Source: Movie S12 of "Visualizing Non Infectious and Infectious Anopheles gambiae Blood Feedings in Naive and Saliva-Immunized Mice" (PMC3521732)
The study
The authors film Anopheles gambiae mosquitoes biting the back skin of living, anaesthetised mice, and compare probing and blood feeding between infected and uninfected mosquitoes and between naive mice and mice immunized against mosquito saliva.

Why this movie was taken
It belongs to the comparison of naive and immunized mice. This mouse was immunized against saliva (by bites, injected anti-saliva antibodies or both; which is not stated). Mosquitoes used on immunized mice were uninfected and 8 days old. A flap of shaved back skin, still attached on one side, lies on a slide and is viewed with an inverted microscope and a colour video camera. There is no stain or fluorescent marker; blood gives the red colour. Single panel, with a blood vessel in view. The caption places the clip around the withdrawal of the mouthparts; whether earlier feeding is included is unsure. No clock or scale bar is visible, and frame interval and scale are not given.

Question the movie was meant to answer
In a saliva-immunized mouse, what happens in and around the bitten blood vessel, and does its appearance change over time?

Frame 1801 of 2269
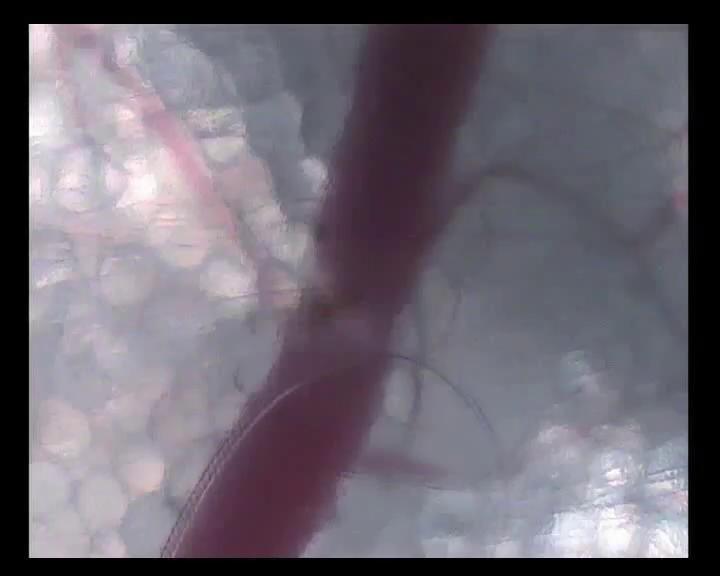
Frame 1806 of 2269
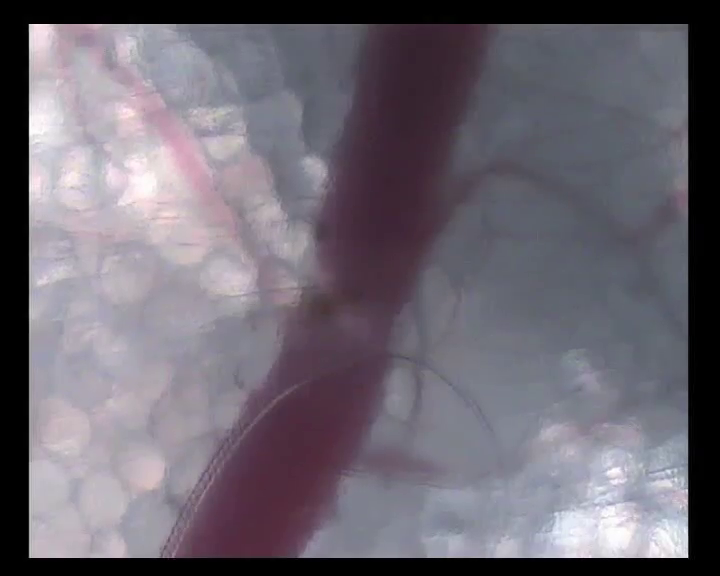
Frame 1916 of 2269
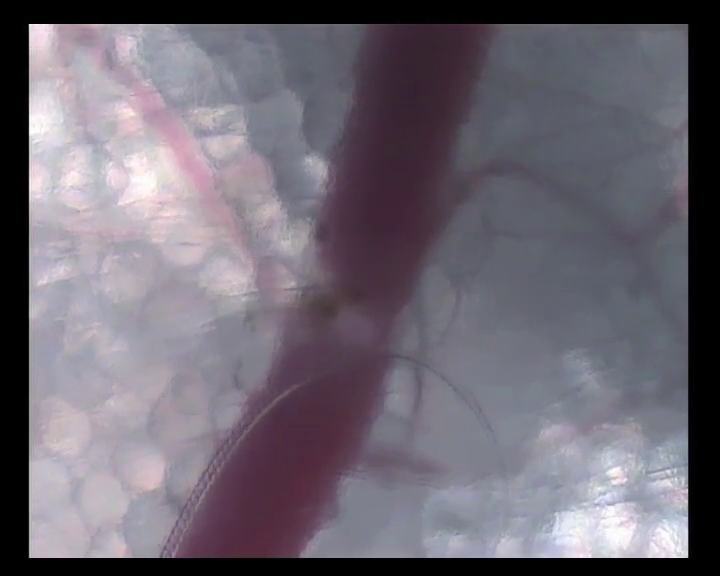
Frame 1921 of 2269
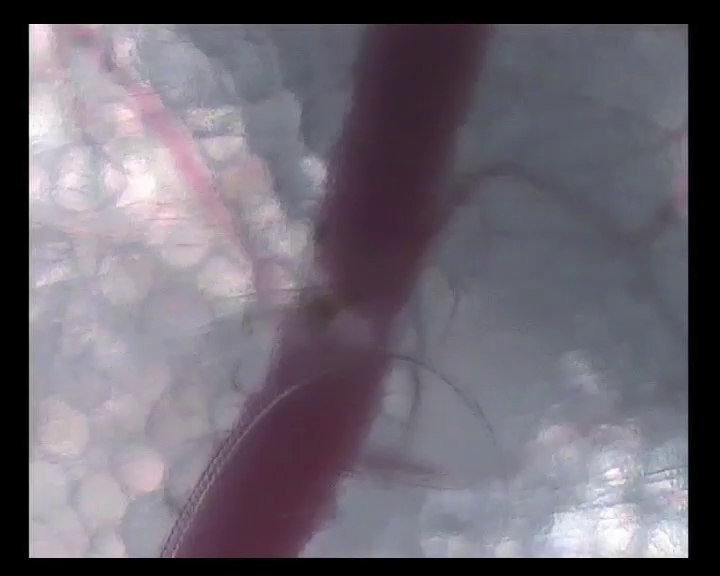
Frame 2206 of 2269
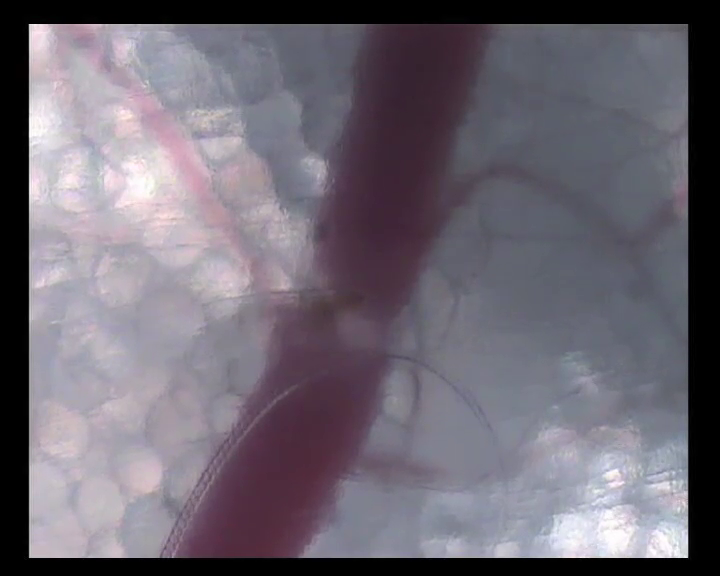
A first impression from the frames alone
A pale rounded body grows at the bite site while the blood column on either side stays dense. The frames show a faint pale patch after the mouthpart movement that becomes a distinct rounded body by 1877-1921 and covers close to half of the vessel's width by 2206-2266. The column above and below keeps its density, so a change in illumination does not explain it. A platelet-rich plug would exclude red cells and look pale. Anopheles saliva normally opposes platelet aggregation, so antibodies that block saliva could favour a plug; that link is inference. The smooth round outline and near fat-cell size keep a dragged adipocyte as a serious rival.

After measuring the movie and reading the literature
Pale blob forms beside mosquito mouthpart in vein
In one filmed bite on a mouse immunized against mosquito saliva, a pale blob slowly becomes clearer in the bitten vein right next to the mosquito's mouthpart, an effect that the source paper already names, counts and films as the 'white area'.

Untested first: without labels, depth or a matched naive vein feed, neither the cause nor the composition of this body can be settled from one movie.

What is seen, in 1 of 1 immunized-mouse movie available, is a pale body that becomes clearer in the bitten vein, beside the brownish end of the mouthparts. Its green intensity is flat near 61 for 1560 frames, then climbs from 70 to 83 between frame 1693 and the end, while the columns above and below stay at about 38 and 44. Its slope, 23.3 per thousand frames, compares with a maximum of 5.2 among 155 control boxes along the vessel. Illumination and focus therefore do not explain it.

The description needs correcting. Contrast doubles but fitted area rises only about 1.4-1.5-fold, so 'clears' fits better than 'grows'; the size is uncertain because the outline meets the edge of the measuring box. A diffuse patch precedes frame 1690. The mouthpart end still appears to be in the vessel in the last frames, although the caption calls it withdrawn. I first read the patch as vanishing and re-forming when the tip moved; a search that follows the patch shows only a dip while the vessel is shifting, so I dropped that claim. The step at the 1677-1685 jolt may also be partly displacement.

The best explanation is a red-cell-poor deposit in the lumen. An adipocyte over the vein remains possible, at about 10%: the gradual clearing speaks against it, and my co-motion test was uninformative. Precipitate and platelet plug cannot be told apart. Flow was not visible, so blocked circulation was not tested.

Four other bite movies lack the body but are not matched controls.

The source paper reports the finding outright. It names the white area, says that it enlarges around the tip in Fig. 4, cites this movie, and counts it in 20 immunized feeds (53%) against none in naive mice, though the two groups also differ in mosquito infection, age and vessel size. It suggests an immune reaction to saliva, citing a tip precipitate seen by Kebaier and colleagues, which was against a sporozoite protein. It never mentions platelets. That reading draws indirect support from platelet aggregates in mosquitoes fed on apyrase-immunized mice, but remains a hypothesis. Little is new here beyond a rough brightness curve from one clip, so I score it low.

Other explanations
1. Platelet-rich plug because antibodies block saliva's antiplatelet proteins (first reader). For: pale, slow clearing at a wall injury; such salivary proteins exist. Against: no label in 1 movie, and the source paper never mentions platelets or thrombus. Cannot be separated from a precipitate; about 42% with mixtures.
2. Adipocyte dragged over the vein. For: fat-cell-like size and roundness; step at the jolt; its small vertical motions correlate with fat (0.67-0.79). That test is uninformative, as it also correlates with the mouthpart (0.72) and motions are below or near one pixel. Against: starts diffuse, contrast then climbs for hundreds of frames at a nearly fixed centre (x about 354-364). About 10%. Depth was not testable.
3. Focus, illumination or compression artefact: against, 155 control boxes flat. Under 3%.
4. Local clearing of red cells by suction, or saliva without antibody: against, the paper's 0 naive feeds. About 5%.

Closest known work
PMC3521732 (source, opened): nearest, same phenomenon and same movie; left over is only a rough brightness time course from 1 clip. PMC2667259 (opened at passages): fluorescent immune complex at the proboscis tip in mice given anti-CSP antibody; differs in antigen, infected mosquitoes and ear tissue; uninfected mosquitoes gave none there. PMC11410810 (opened at passages): platelet aggregates in the midgut blood of Anopheles gambiae fed on apyrase-immunized mice; in the mosquito, not the host vein. PMC6395645 (opened at passages): blocking the salivary antiplatelet protein prolongs probing; the passages read show no vessel imaging.

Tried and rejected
Loss and re-formation of the patch as the tip moves (1 event): dropped. The fixed-box contrast goes 6.0, -1.5, 3.9, but a search that follows the patch finds only a dip (4.0 to 2.2 at frame 1613, back to 3.3 by 1621) while the vessel itself moves, so displacement may explain it. Threshold area as a size measure: merges with the edge. Co-motion with fat or mouthpart: motions too small. Vessel-width fits near the bite: inconsistent. Blocked flow: lumen variation no greater than background before or after, so flow is not visible and stasis is untested.

